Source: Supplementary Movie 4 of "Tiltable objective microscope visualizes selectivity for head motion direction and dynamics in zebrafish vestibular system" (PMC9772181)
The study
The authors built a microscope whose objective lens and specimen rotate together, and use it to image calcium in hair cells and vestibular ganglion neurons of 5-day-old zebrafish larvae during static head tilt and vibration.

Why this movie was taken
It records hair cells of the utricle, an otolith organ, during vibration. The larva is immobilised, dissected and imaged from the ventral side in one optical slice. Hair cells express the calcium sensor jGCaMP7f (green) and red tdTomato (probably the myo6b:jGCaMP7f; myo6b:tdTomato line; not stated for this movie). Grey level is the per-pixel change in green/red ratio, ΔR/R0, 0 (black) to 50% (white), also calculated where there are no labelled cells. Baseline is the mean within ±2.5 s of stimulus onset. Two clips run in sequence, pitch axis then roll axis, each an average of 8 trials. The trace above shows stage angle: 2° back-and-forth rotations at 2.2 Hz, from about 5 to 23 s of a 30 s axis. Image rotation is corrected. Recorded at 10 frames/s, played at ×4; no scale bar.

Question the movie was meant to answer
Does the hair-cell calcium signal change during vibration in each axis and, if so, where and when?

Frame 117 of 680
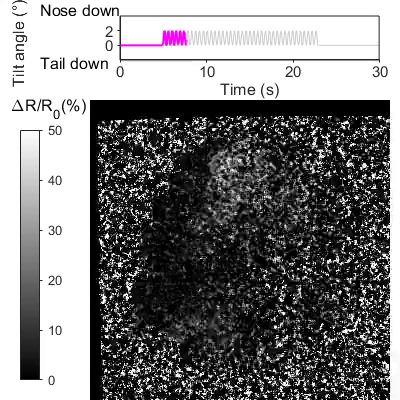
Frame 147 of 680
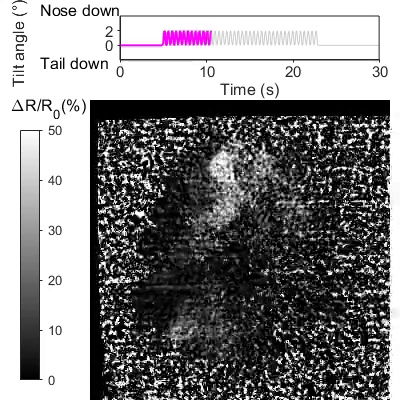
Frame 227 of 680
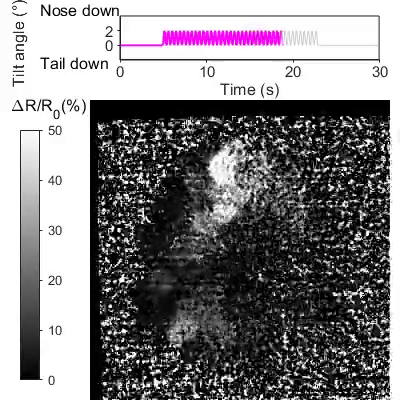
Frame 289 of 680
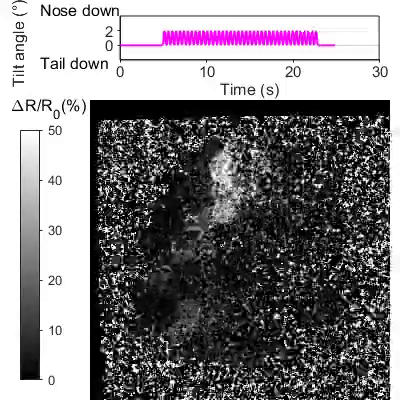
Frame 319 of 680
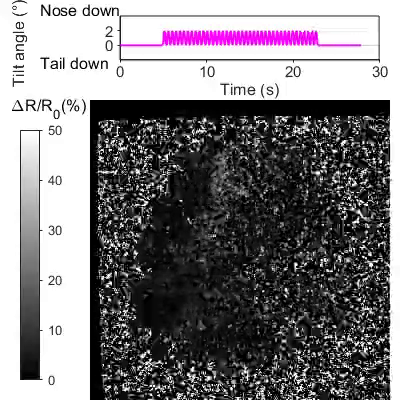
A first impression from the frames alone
The strongest pitch-vibration cell has static tuning opposite to most of its neighbours and to the mean tilt. Frames show one cell leading the rostral patch throughout pitch rocking, with parts at the 50% ceiling. The notes' comparison with the static-tilt movie gives it a tail-down preference, while most cells at that end prefer nose-down and the stage swings only from 0 to 2° nose-down. The mean tilt should therefore oppose this cell. Inference: it may be a minority-polarity cell with an unusually vibration-sensitive bundle, or the 1° nose-down bias may move it to a more sensitive operating point. Summed calcium entry that is larger for opening than for closing explains why it responds at all, but not why it responds most.

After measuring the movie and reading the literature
Strongest shaking-sensitive balance cell prefers the opposite tilt
In one young zebrafish balance organ, the one cell whose calcium rises most during head-to-tail rocking prefers tail-down tilt, as expected for its place just beyond the line where cell directions reverse, and it shares that preference with about half of its immediate neighbours.

First, what cannot be said. This is one cell of 83 in one utricle, the fish carried no striola label, no bundle stain exists, and rocking was never centred on 0°. Neither the cause of this cell's rank nor any rule about polarity and vibration can be tested here.

The larval utricle carries hair cells of opposite direction preference on the two sides of a reversal line close to its rostral and lateral margin. The first reader noticed that the cell most strongly driven by pitch vibration prefers tail-down tilt, against most of the rostral patch and against the stage's small nose-down offset.

The cell is real. During sustained rocking it averages 43% ΔR/R0, from 2.4% at baseline, with about a fifth of its pixel values at the display ceiling. The runner-up, a nose-down cell, reaches 39%; the unclipped bars of Fig. 3e, read by eye, put the gap at roughly 44% against 32%. Registration to the static-tilt movie (r=0.88) gives this cell about 82 to 113% for tail-down and near zero for nose-down. That pixel result would reverse with an error of about 8 px towards caudal, but the paper draws the same outlines in both experiments and colours this cell tail-down.

The contrast with its neighbours is overstated: about 4 of 7 adjacent cells are also tail-down. It sits at the border, on the side where tail-down is expected. Of three rostral tail-down cells measured, vibration responses are 43, 28 and about 10%, and the last has the strongest tail-down response of that group, 193%. In this small sample, tail-down preference neither ensures nor prevents a strong vibration response.

The operating-point idea is implausible by calculation. A 1° mean tilt is 0.017 g, predicting about 1.4% by the paper's mean sensitivity, while vibration peaks at 0.529 g and goes both ways. The same bias acts on the weakly responding tail-down cell.

The best account (about 80%) is a striolar or peristriolar cell just rostral to the reversal line. The paper reports that striolar cells preferentially transduce vibration and that tail-down tilt activates the rostral edge. The six-utricle maps place some tail-down positions within the rostral striola, though the longest tail-down arrow lies where vibration bars are small. Electron microscopy independently places the reversal line near the lateral edge.

Both properties of the cell are plotted in the source paper, though I found no passage joining them. What remains is a population question, whether vibration sensitivity differs across the reversal line within the striola, which the six-utricle source data could answer and this movie cannot.

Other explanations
1. The 1° nose-down mean tilt moves the cell to a better operating point. Not tested directly (no centred or tail-down rocking exists). Against, by calculation: 1° is 0.017 g, which predicts about 1.4% ΔR/R0 from the paper's mean of 79.7%/g, or about 1.7% for this cell, whereas the peak vibration acceleration is 0.529 g, about 30 times more, and goes both ways. The same bias acts on the other 2 rostral tail-down cells measured, one of which gives only about 10%. Probability about 4%.
2. An unusually sensitive bundle or unusually well-coupled individual cell, beyond ordinary striolar spread. Compatible with the data, untestable here. Probability about 12%.
3. Mis-registration, so that the vibration cell and the tail-down cell differ. The brightest rostral tail-down cell is indeed a different cell, and a caudal error of 8 px would reverse the pixel result, but the vibration cell itself is tail-down in the matched outlines of Figs 2d/2f/3e. Probability about 3%.
4. Motion or ratio artefact. Against: slow rise and decay with a cell-shaped outline; neurons with a calcium-insensitive fluorophore stay within ±5% during vibration. About 1%.

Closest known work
PMC9772181 (source, opened): nearest known. Same cell plotted in both stimuli, striolar preference for vibration, tail-down rostral edge. Left as new: only the statement that the top pitch-vibration cell of this one utricle (1 of 83) is tail-down, which can be read off Figs 2 and 3.
PMC9420129 (opened, passages only): EM map of 91 hair cells, LPR near the lateral edge, 77 cells medial to it; same anatomy, no activity recorded.
PMC11556791 (abstract opening only, not opened): in zebrafish, Emx2 confers reduced mechanosensory properties on hair cells, in a paper on neuromasts and mouse otolith organs; a lead only.
PMC5371610 (abstract opening only, not opened): striolar afferents with low thresholds to high-frequency vibration; no cell-by-cell polarity comparison in what I saw.

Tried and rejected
Tested whether the vibration cell is the brightest rostral tail-down cell: it is not (217,144 versus 224,165). Shifted the static maps by up to ±12 px: tail-down holds for most errors of up to 4 px and fails for caudal shifts of about 8 px or more, so I relied on matched outlines in the figures. Looked for repeated frames: 38 identical consecutive pairs, of which only the first ten (title or opening frames) were listed, so this check is incomplete. Cycle-locked responses were not tested. No per-cell statistics across utricles were possible. A non-responding lateral-edge ROI reads 13.5% in vibration but 11.7% at baseline, so clipped noise lifts values in dim regions; the bright cell's baseline is only 2.4%.

